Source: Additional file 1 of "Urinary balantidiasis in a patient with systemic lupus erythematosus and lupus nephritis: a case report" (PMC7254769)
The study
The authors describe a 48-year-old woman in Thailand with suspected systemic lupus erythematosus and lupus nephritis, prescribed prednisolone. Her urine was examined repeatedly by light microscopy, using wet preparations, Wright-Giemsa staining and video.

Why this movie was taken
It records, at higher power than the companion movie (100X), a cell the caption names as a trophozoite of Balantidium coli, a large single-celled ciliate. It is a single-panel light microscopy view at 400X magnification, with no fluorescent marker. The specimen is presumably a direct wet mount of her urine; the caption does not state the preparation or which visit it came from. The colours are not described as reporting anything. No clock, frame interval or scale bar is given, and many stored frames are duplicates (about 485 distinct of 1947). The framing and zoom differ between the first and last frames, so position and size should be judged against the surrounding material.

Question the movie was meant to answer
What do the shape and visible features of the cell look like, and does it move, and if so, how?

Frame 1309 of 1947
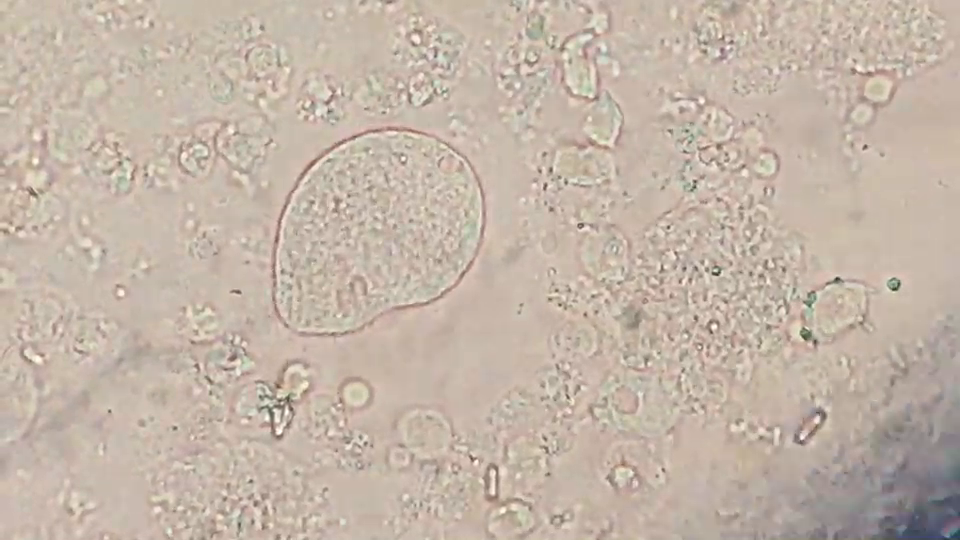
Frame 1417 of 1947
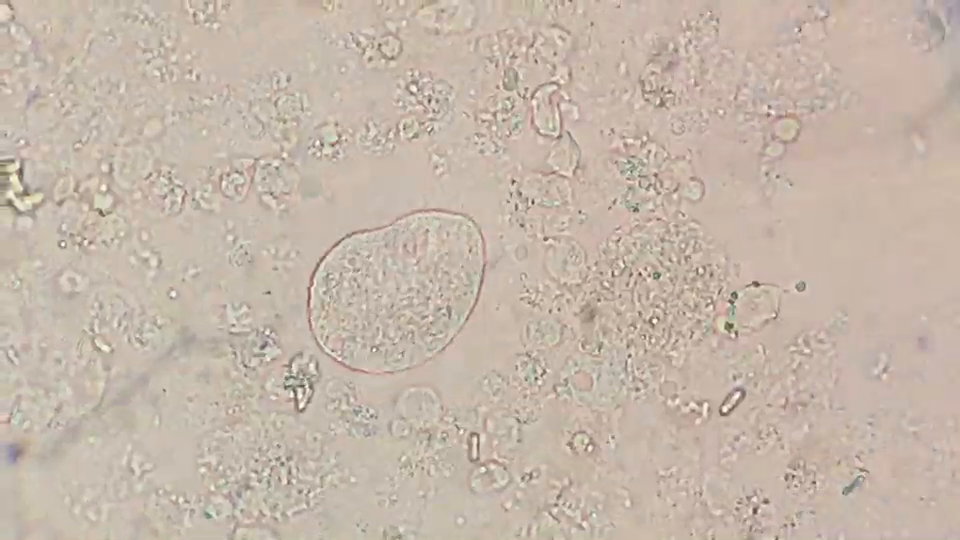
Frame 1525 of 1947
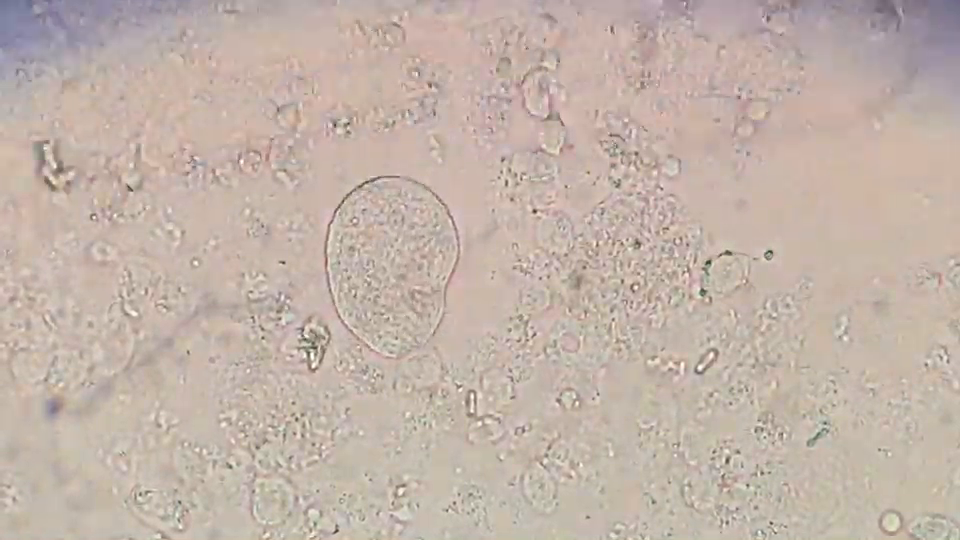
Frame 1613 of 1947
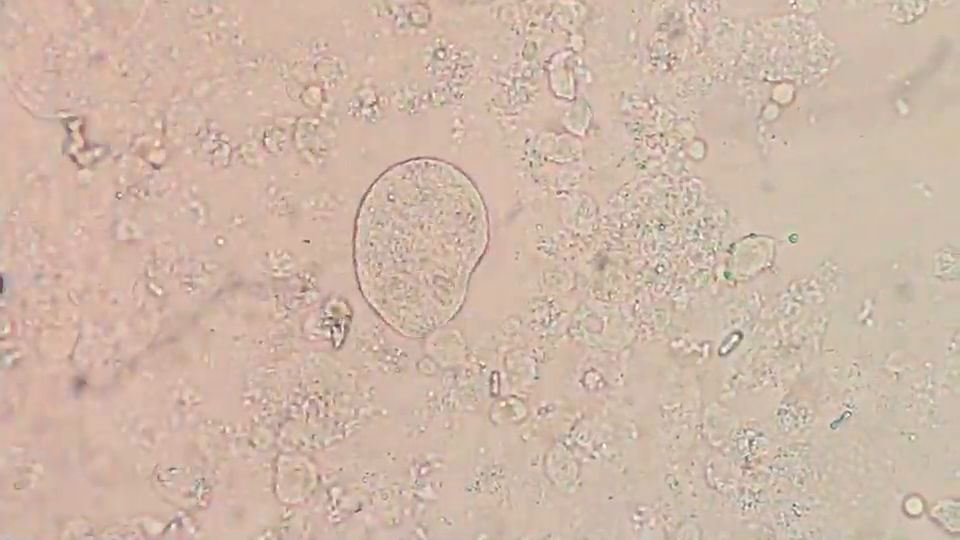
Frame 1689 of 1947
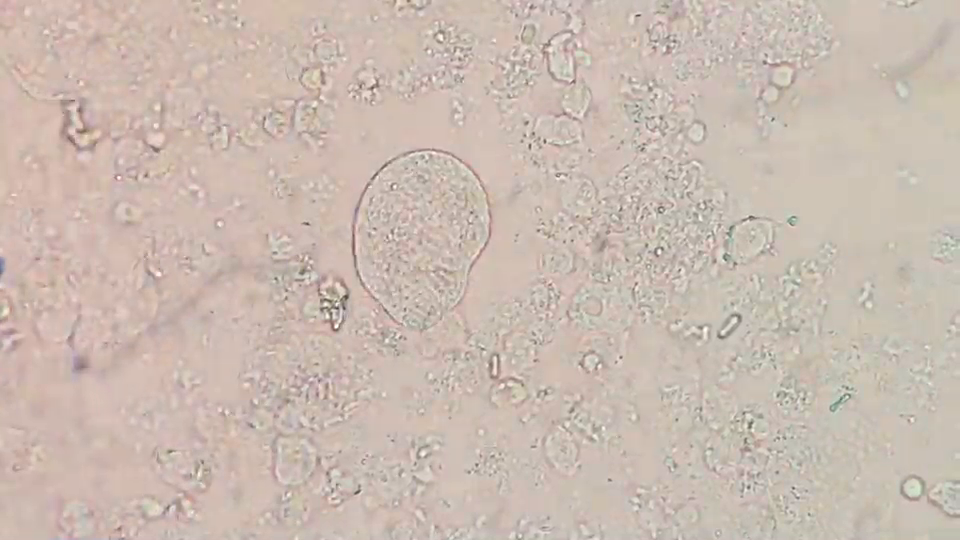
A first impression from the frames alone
Streaks may fan across the lobe instead of marking only an oral pocket. Frames show short streaks close to the notch at 1389-1500. In the clearer views at 1556-1667, several roughly parallel or fanning lines seem to extend further across the lobe. Established knowledge: ciliates carry ciliary rows along grooves, and Colpoda has ridged furrows at the front beside its mouth. Inference: these lines may be body ciliary rows or furrows meeting the oral region, a feature that could help identify the cell. Compression and sharpening could create or exaggerate fine lines.

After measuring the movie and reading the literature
Fixed mouth structure, few faint lines, one cell
In the one ciliate filmed at high power in a patient's urine, a hairpin-shaped structure beside a notch in its side turns with the cell, and a few lines next to it show in only part of the movie, so the claim that lines fan across the whole lobe is not borne out.

Two things should be said first. The nature of the lines cannot be tested here: there is no staining, focus series or sequence, and only one cell was filmed at this power. And the claim of lines fanning across the lobe came out against the reader.

The cell turns almost on the spot, so a real structure must turn with it while a compression pattern stays with the screen. In a cell-centred view, a hairpin with a parallel bar lies beside the notch. Its axis keeps to the cell (0.94) and not to the screen (0.09), and its patch exceeds the displaced-patch null in 12 of 12 windows. Matching single frames to an average made from other frames finds it in 115 of 210, including 58 of 59 in frames 1365-1597, but only 16 of 62 after 1701. Its coherence alone barely exceeds the grainy body, and its late profile falls below the null.

About three further lines lie next to the hairpin toward the tip. They are found in 39 of 46 frames of 1417-1597, including 16 of 16 while the cell was turning, so they are not simply pixel pattern. They are found in only 12 of 164 frames elsewhere. Beyond them, lines are found in 7 of 46 frames, and the far side of the lobe has no preferred direction. The apparent change of angle round the tip in 1601-1697 is not repeated in two other windows, and in two turning windows the tip axis is near that of averaging smear.

The simplest reading is a mouth cavity with its ciliary fields opening at the side notch; the three neighbouring lines may be body rows or more of the mouth. Cilia do project from that edge at 1501 and 1621. In the coarser companion movie the lines cannot be seen; 4 of 6 cells clearly show a one-sided hollow.

The source paper marks a side notch as cytostome (Fig. 1D), shows a loop beside it (1B) and gives 30 x 37.5 um (1C), without mention of rows. Urinary B. coli elsewhere is described as larger with a mouth at the front tip. Colpoda in urine is described as kidney-shaped with its mouth a third of the way back. Outline, mouth position and size favour a colpodid, but the lines add little, because B. coli is striated too. This is a modest supporting detail for a suspected misidentification of one cell.

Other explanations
(a) Oral structure only, with everything beyond the next few lines being compression and random grain: about 50%, and it fits the far-lobe and farther-line counts (7 of 46; 2 of 62). For the three next lines themselves, compression alone is about 15%, since they were found in 16 of 16 frames while the cell turned (1417-1480).
(b) Moving surface cilia rather than rows: about 20%. For: cilia seen at 1501 and 1621, tip lines change after 1565-1589. Against: the hairpin is long-lasting.
(c) B. coli with apical vestibule and uniform rows: about 25% for identity. For: authors' diagnosis, pellicle striation is known in B. coli. Against: mouth structure lies on the side, small size.
(d) Smear from averaging a turning cell: contributes at the tip (axes 175 and 148 deg in two rotating windows are near tangential), but not to the hairpin or next lines, which are found in single frames.

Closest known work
Nearest: PMC8229052 (opened, most of text): Colpoda from human urine, about 40 x 20 um, kidney-shaped, mouth cleft one-third from the front; lists earlier urine cases (Guy 1968, Costache 2011, Katsuhiko 2006; none opened). Same sample type and outline; differs in having no account of oral lines. I did not find the Thai case mentioned in what I read.
PMC13209594 (opened, passages): Colpoda with parallel oral polykinetids in a vestibulum and spiral body rows beside the preoral suture; a much larger, silver-stained species.
PMC9595136 (opened, passages): vestibular opening and diagonal groove as key Colpoda features.
PMC10350665 (200 x 50 um, mouth at tapering front, longitudinal striation) and PMC5343126 (61 x 51 um, mouth at pointed front), both opened in passages: urinary B. coli.
Left as new: only that this cell's mouth structure and a few adjoining lines can be followed in the movie.

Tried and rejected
Rejected: lobe-wide fan; far-lobe lines; lobe coherence without rim exclusion (redone in 20); pure compression origin of the hairpin. My first version rested the outer lines on one pair of averages; the per-frame counts in a check show these hold for the three next lines in 1417-1597 only. Absolute spacing not given: no scale bar. No open comment on this case found.

